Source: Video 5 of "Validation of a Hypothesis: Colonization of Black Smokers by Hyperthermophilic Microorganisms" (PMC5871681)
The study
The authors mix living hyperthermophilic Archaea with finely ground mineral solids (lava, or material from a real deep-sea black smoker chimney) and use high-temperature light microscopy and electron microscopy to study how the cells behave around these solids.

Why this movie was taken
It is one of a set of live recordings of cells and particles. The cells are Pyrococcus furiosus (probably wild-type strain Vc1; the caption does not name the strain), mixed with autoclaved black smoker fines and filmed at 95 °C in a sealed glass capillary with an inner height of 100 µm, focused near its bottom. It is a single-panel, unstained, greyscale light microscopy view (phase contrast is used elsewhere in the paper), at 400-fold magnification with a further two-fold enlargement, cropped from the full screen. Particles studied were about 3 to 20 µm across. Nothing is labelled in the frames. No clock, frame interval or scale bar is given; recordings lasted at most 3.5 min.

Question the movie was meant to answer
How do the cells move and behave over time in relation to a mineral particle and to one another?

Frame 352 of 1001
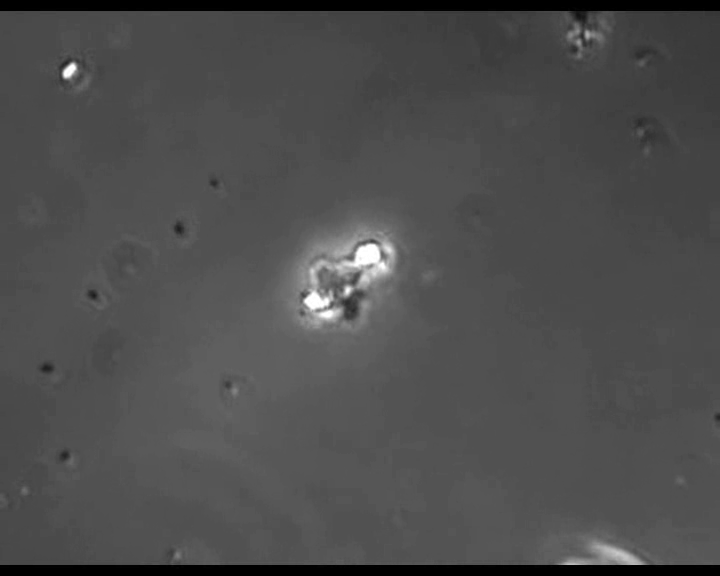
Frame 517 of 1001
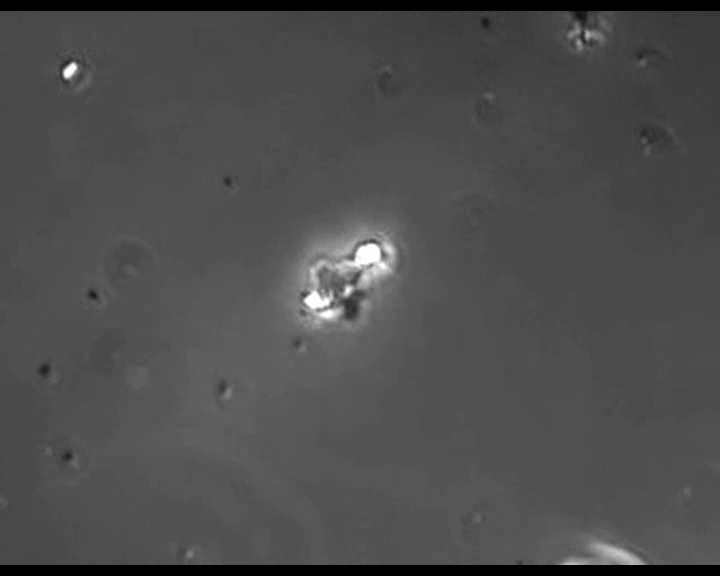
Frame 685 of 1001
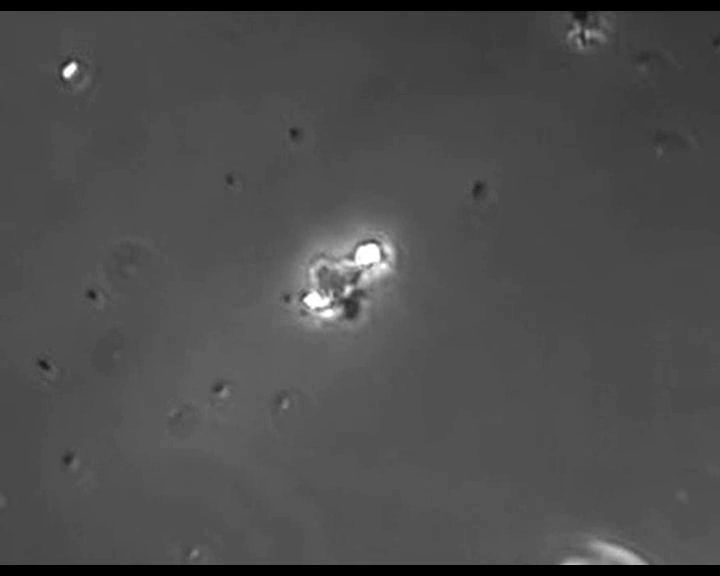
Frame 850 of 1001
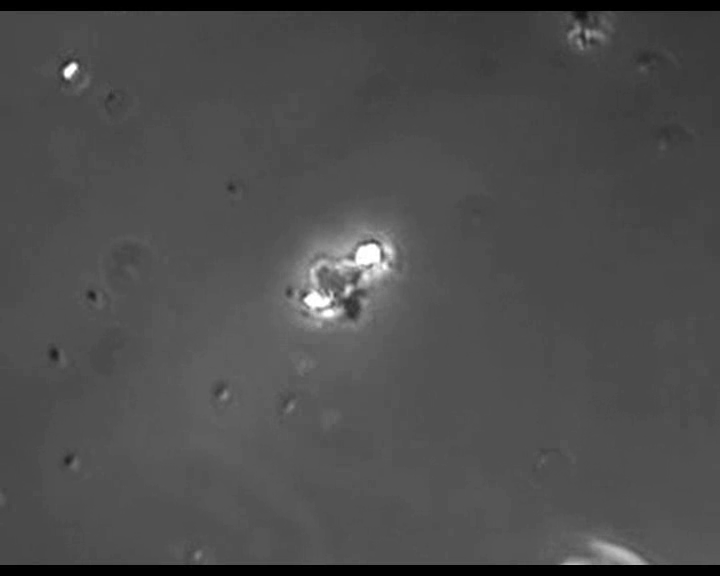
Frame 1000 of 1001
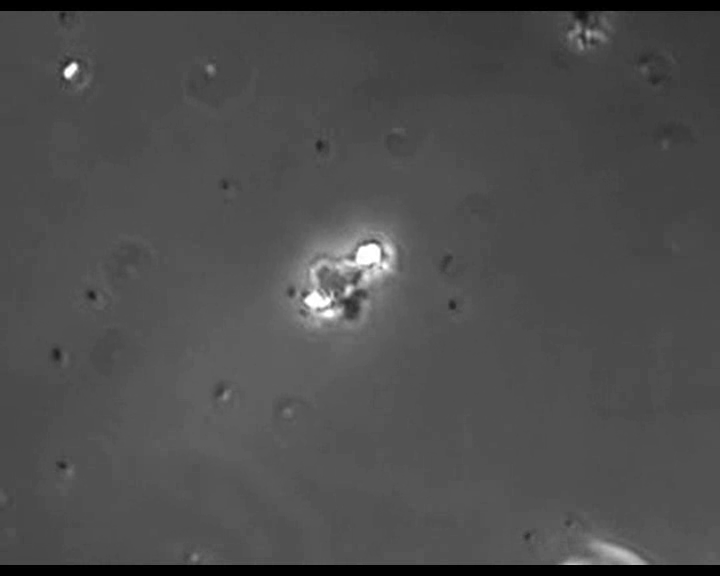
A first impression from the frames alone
One free cell leaves the drift, swims to the mineral and stays beside it through later flow changes. Frames: the cell turns out of the down-left drift and runs more than 30 diameters, with bends. It touches the grain near frames 521-525 and is fixed at the left edge by about 535. It remains to the end despite an overriding cell, a flow reversal and the returned drift. The path is not straight: it runs left, then up, then veers to the left edge. Inference: this is an archaellum-driven run followed by anchoring. A curved path suits wall-guided swimming and chance encounter at least as well as sensing. A rough speed limit follows from the background: if all 1001 frames fit in 3.5 min at even spacing, the mean interval is at most about 0.21 s, so half a diameter per frame means at least about 2.4 diameters per second. A recording skip near frame 468 makes the joined track less certain.

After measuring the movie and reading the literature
Swimming archaeon reaches a mineral grain and stays
In one recorded case, a heat-loving archaeal cell swims up to a black-smoker mineral grain and a cell, probably the same one, then stays trembling beside it to the end of the film, which is the kind of event the movie was published to show.

The question is whether one free Pyrococcus cell really swam to the mineral grain and stayed there. The tests that would settle cause could not be run: there is one capture, no inert-grain control, and archaella are invisible here.

The swim is real, in one of one tracked case. A dark cell enters low in the field at frame 439 and rises towards the grain at about 4.5 pixels per frame, more than half its apparent width. It does not break out of a strong current: its neighbours were slowing almost to rest, so the drift had largely lapsed. That still supports self-propulsion, because nearby cells barely moved.

The recording skip at frames 467-469 is also real. The target and one neighbour jump by almost the same amount, (-70,+58) and (-72,+62) pixels, and a second probably jumps the same way, while cells stuck to the glass stay put. Drift during the missing time carried the free cells along. The same cell probably continues, at the same speed, to the grain's lower-left corner at 521-525.

The first reader missed a second weak link. After 525 the cell merges with a dark spot present on the grain since frame 1. Nothing separate is visible in three of three decoded frames (527-531), and a body emerges at the left edge at 533. The distance fits the cell's own speed, so I infer the same cell (about 0.8).

The body stays to the end, through a flow reversal and returning drift. Another cell reached the same edge at 541-547 and passed on, so one of at least two visitors stayed. The retained body jitters by 1.79 pixels early and 0.67 late, ending 2.5 pixels closer to a spot on the grain. This could be a loose tether tightening, but three of three glass-side control cells also quietened, so that reading is weak.

Grain or glass? The grain jolts twice. At 581 the body moves with it and a glass-bound cell in the same rows does not; at 571 it does not clearly follow, and its small fluctuations match the grain's no better than distant cells do. Attachment to the grain, or to a cell on it, is favoured at about 0.65, not shown. Sensing cannot be separated from chance.

The paper already reports this. The caption is binding of a P. furiosus cell to another attached to a black smoker particle, and the text describes trembling before adhesion. A related paper gives flagella roles in swimming, adhesion and cell contacts. By eye, two of four other movies show a cell settling beside a grain. Only measurements on one cell are added.

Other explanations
1) Identity swap (about 0.2): the swimmer left focus at 525-531 and another cell, or one already on the grain, moved out at 533. For: nothing visible at 527-531. Against: the 525-to-535 displacement is about 20 px in 10 frames, within the cell's own speed, and the old dark spots at the grain are still there afterwards. 2) Anchored to the glass beside the grain (about 0.3). For: in the jolt at 571 the body did not clearly move with the grain (2.55 against 0.19 px, filtered); correlation with the grain 0.21, no better than glass-side cells L1 0.38, L2 0.21, L3 0.49, U 0.28. Against: at 581 the grain moved 4.05 px and the body 3.39 px, while a glass-bound cell in the same image rows moved 0.03 px; but left-hand cell L3 moved 1.91 px, body noise is about 1.25 px, and the jolts lie next to a probable recording skip (569-583). 1 of 2 jolts: not decisive. 3) Passive advection (about 0.05): neighbours were nearly still. 4) Sensing or chemotaxis against chance encounter: cannot be tested from one encounter. 5) Bound to mineral directly or to a cell on it: the dark spots at (303,295) and (302,312) were there from frame 1, but the pixels do not show whether they are cells.

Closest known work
Nearest opened: PMC5871681, the source paper: same movie and same event class; lacks tracking, the skip, the gap and the jitter measurement. Left as new: only those measurements on one cell. PMC4263178 (opened at passages): states that P. furiosus flagella serve swimming, adhesion to surfaces including cells of its own species, and cell-cell connections, citing Näther et al. 2006 (PMC1595509, not opened); no live event on a mineral in the passages read. Herzog and Wirth 2012 (PMC3298134, tried, not in the open collection): cited by the source for fast and zigzag modes. PMC12423643 (search listing only): surface dwell times of microbes by holography; not opened.

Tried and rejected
Grain jolts at 571 and 581 as a natural anchorage test: followed in 1 of 2, beside a probable skip. Control coordinates in a check were wrong and were discarded; a check used corrected ones. Jitter fall as evidence of tightening: weakened, since 3 of 3 controls also fell. Encounter rate against virtual grain positions: not run, since automatic detection near the grain is dominated by its flickering edge and only one capture exists. Frame rate: mean-difference peaks about every 75 frames would fit 3 s key frames at 25 frames/s; a guess only, not used for speeds. No consecutive decoded frames are exact repeats.

